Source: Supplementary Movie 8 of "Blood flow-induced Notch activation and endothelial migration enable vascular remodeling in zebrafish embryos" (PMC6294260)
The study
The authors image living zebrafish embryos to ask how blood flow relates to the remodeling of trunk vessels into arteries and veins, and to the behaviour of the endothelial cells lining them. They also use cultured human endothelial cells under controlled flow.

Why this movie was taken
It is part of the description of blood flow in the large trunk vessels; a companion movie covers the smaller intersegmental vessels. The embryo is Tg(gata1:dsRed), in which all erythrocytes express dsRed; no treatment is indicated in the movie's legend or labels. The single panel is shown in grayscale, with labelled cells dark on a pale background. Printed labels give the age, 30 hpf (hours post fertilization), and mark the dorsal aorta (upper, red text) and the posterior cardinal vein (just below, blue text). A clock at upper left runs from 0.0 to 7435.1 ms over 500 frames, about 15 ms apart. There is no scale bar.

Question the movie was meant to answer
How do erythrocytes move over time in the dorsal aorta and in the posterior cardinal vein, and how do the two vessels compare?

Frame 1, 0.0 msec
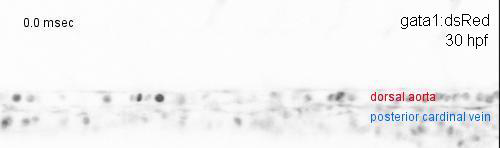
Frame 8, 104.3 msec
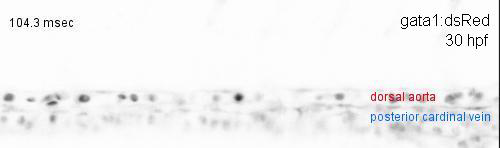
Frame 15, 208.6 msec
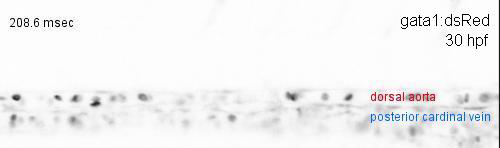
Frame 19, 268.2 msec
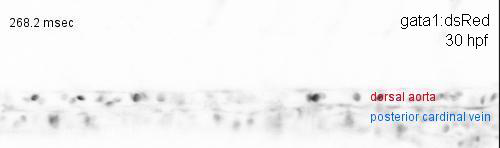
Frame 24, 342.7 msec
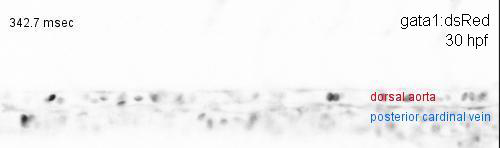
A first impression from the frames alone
The vein has its own small pulse, locked to the heart but late: it is slowest as the aorta surges and fastest about 200 ms after the aortic upstroke. Seen: in every beat, venous erythrocytes slow to about 0.37 cell diameter per 15 ms during the aortic surge and quicken to about 0.65 as the aorta runs down. The swing is just under twofold, against seven- to eightfold in the aorta. The clearest stretches are frames 24-36 and 270-288. Established: resistance and compliance damp and delay a pulse. Inference: the arterial pulse probably crosses the tail's vessels and reaches the vein late. Rivals are suction or back-pressure from the heart's inflow, and direct squeezing of the vein by the distending aorta next to it. Venous endothelium would then feel a weak oscillation opposed in time to the arterial one, rather than steady flow.

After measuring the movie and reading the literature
Vein blood pulses weakly, a quarter-beat behind aorta
In one 30-hour zebrafish embryo, blood cells in the main trunk vein sped up and slowed down nearly twofold in all 13 measured heartbeats, about a quarter of a beat after the aorta, a weak late pulse that the paper's own velocity graph shows but its text does not describe.

What is untested comes first: why the vein pulses late. The heart is out of view, the tail circuit was not interrupted, and the one directional test, a tail-to-head delay along the vein, found none (0.2 ms/100 px, CI -6.1 to 5.4).

What is seen is firm for this one embryo. With each heartbeat the aorta fires cells tailward in a burst; the vein below carries them back almost steadily, but not quite. Both vessels share a 1.95 Hz beat. Over 13 of 13 beats the aorta swings about eightfold and the vein about 1.8-fold, 3.3 to 5.9 px/frame, slowest at the foot of the aortic upstroke (+4±35 ms) and fastest at +201±25 ms. These are the first reader's numbers. All 14 single cells followed through both windows were faster in the late one. None of 2,000 phase-randomised surrogates reached the measured amplitude. Both refutations that the reader proposed fail: sharp and blurred cells give the same cycle, and so do all five row bands across the vein, with motion opposite to the aorta's.

One correction: the pulses are not opposed. The lag is 123 ms of 516, a quarter cycle, and an inverted aortic trace predicts the vein poorly.

The likeliest account, about 55%, is that resistance and compliance damp and delay the arterial pulse. The measured damping alone predicts a lag of 106 ms. A 280 ms filter of the aortic trace, fitted on half the beats, predicts the other half with R2 0.92-0.94, better than a delayed copy (0.88) or a sinusoid (0.85). Against it stand the missing tail-to-head delay and a second harmonic larger than one compartment allows. Suction or back-pressure at the heart, about 30%, cannot be excluded. Squeezing by the aorta is disfavoured: the tissue between the vessels moves with the beat, but the vein's cell column shifts without narrowing, and the timing is wrong.

Is it new? Mostly not. The paper's Fig. 4a plots all four vessel types, and its PCV curve, digitised by eye, has gain 0.20 and lag 113 ms, matching the movie. The text says only that PCV dynamics resemble venous ISVs. In size they do; in timing the plotted curves do not, the venous ISV being in phase with the aorta. Methods do not say how the curves were aligned, and embryos were imaged under anaesthetic. Supplementary Fig. 1 shows aortic speed only. A later network model assumes a less pulsatile vein with adjustable lag (PMC10721208). What the endothelium makes of the timing was not tested. The late venous pulse is real, already plotted, probably ordinary, and undiscussed.

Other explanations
1. Suction or back-pressure from the heart's inflow: about 30%, alone or with transmission. Not testable here. For: a trough at the aortic upstroke is what arrested inflow around ejection could give (inference); the extra second harmonic leaves room for it. Against: no head-to-tail delay is resolved (0.2 ms/100 px, CI -6.1 to 5.4), but one is not excluded either.
2. Direct squeezing by the distending aorta: about 10%. For: the sheet between the vessels moves with the beat, 0.12-0.14 px amplitude against a 0.02-0.03 px null, most ventral 162-165 ms after the upstroke. Against: the cell column in the vein shifts by about 0.2 px while its width stays at 5.1-5.2 px (this is cell position, the vein wall itself is not labelled). Headward flow driven by squeezing should peak when the wall moves fastest (about 33 ms), not at about 230 ms. Local squeezing should change the pulse along the vein; the gradient in that phase is -0.04 px/frame per 100 px, CI -0.11 to 0.02, small but not shown to be zero.
3. Artefact (aortic light, focus, mis-tracking, motion): under 2%. Opposite direction, same phase in 5 of 5 row bands, same in sharp and blurred signal, 14 of 14 cells.

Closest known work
NEAREST: PMC6294260 (source, opened): the weak, late PCV pulse is already plotted in Fig. 4a. Left as new: only the stated lag, the contrast in timing with venous ISVs, and the filter fit.
PMC10721208 (opened, passages): CFD of the 2 dpf caudal network; caudal-vein pressure inputs have lower pulsatility, longer systolic rise and phase-lag terms. The damped, laggable vein is a model input tuned to peak velocities, not a measured venous phase.
PMC9251365 (opened, passages): red-cell tracking in DA/CA and PCV/CV at 2-6 dpf; peak velocities; no artery-to-vein lag in the passages read.
PMC1955438 (opened by keyword): DA laser-scanning velocimetry; no match for vein.
PMC11632009 (opened by keyword): no match for pulsatility terms.
A paper on capacitive pulse propagation in the zebrafish embryo recalled from memory was not found: a lead only, and it may cover the mechanism.

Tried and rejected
Phase against position in the vein to separate tail from heart: no slope resolved in either run, though the same method found the DA's head-to-tail delay, 5.5 ms/100 px, CI 3.7-6.9. Vein narrowing: width of the cell column flat. Inverted aortic trace as predictor of the vein: poor. Movie 7 for arterial-venous ISV timing: noisy velocimetry, peaks at 2.01 and 2.08 Hz, maximum correlation 0.14; the panels look like separate recordings, so it neither supports nor contradicts the in-phase venous ISV curve. Far-right plexus window (x 440-495): slow and noisy, left out of the slope fit (phase 229±14 ms, modulation 0.48).

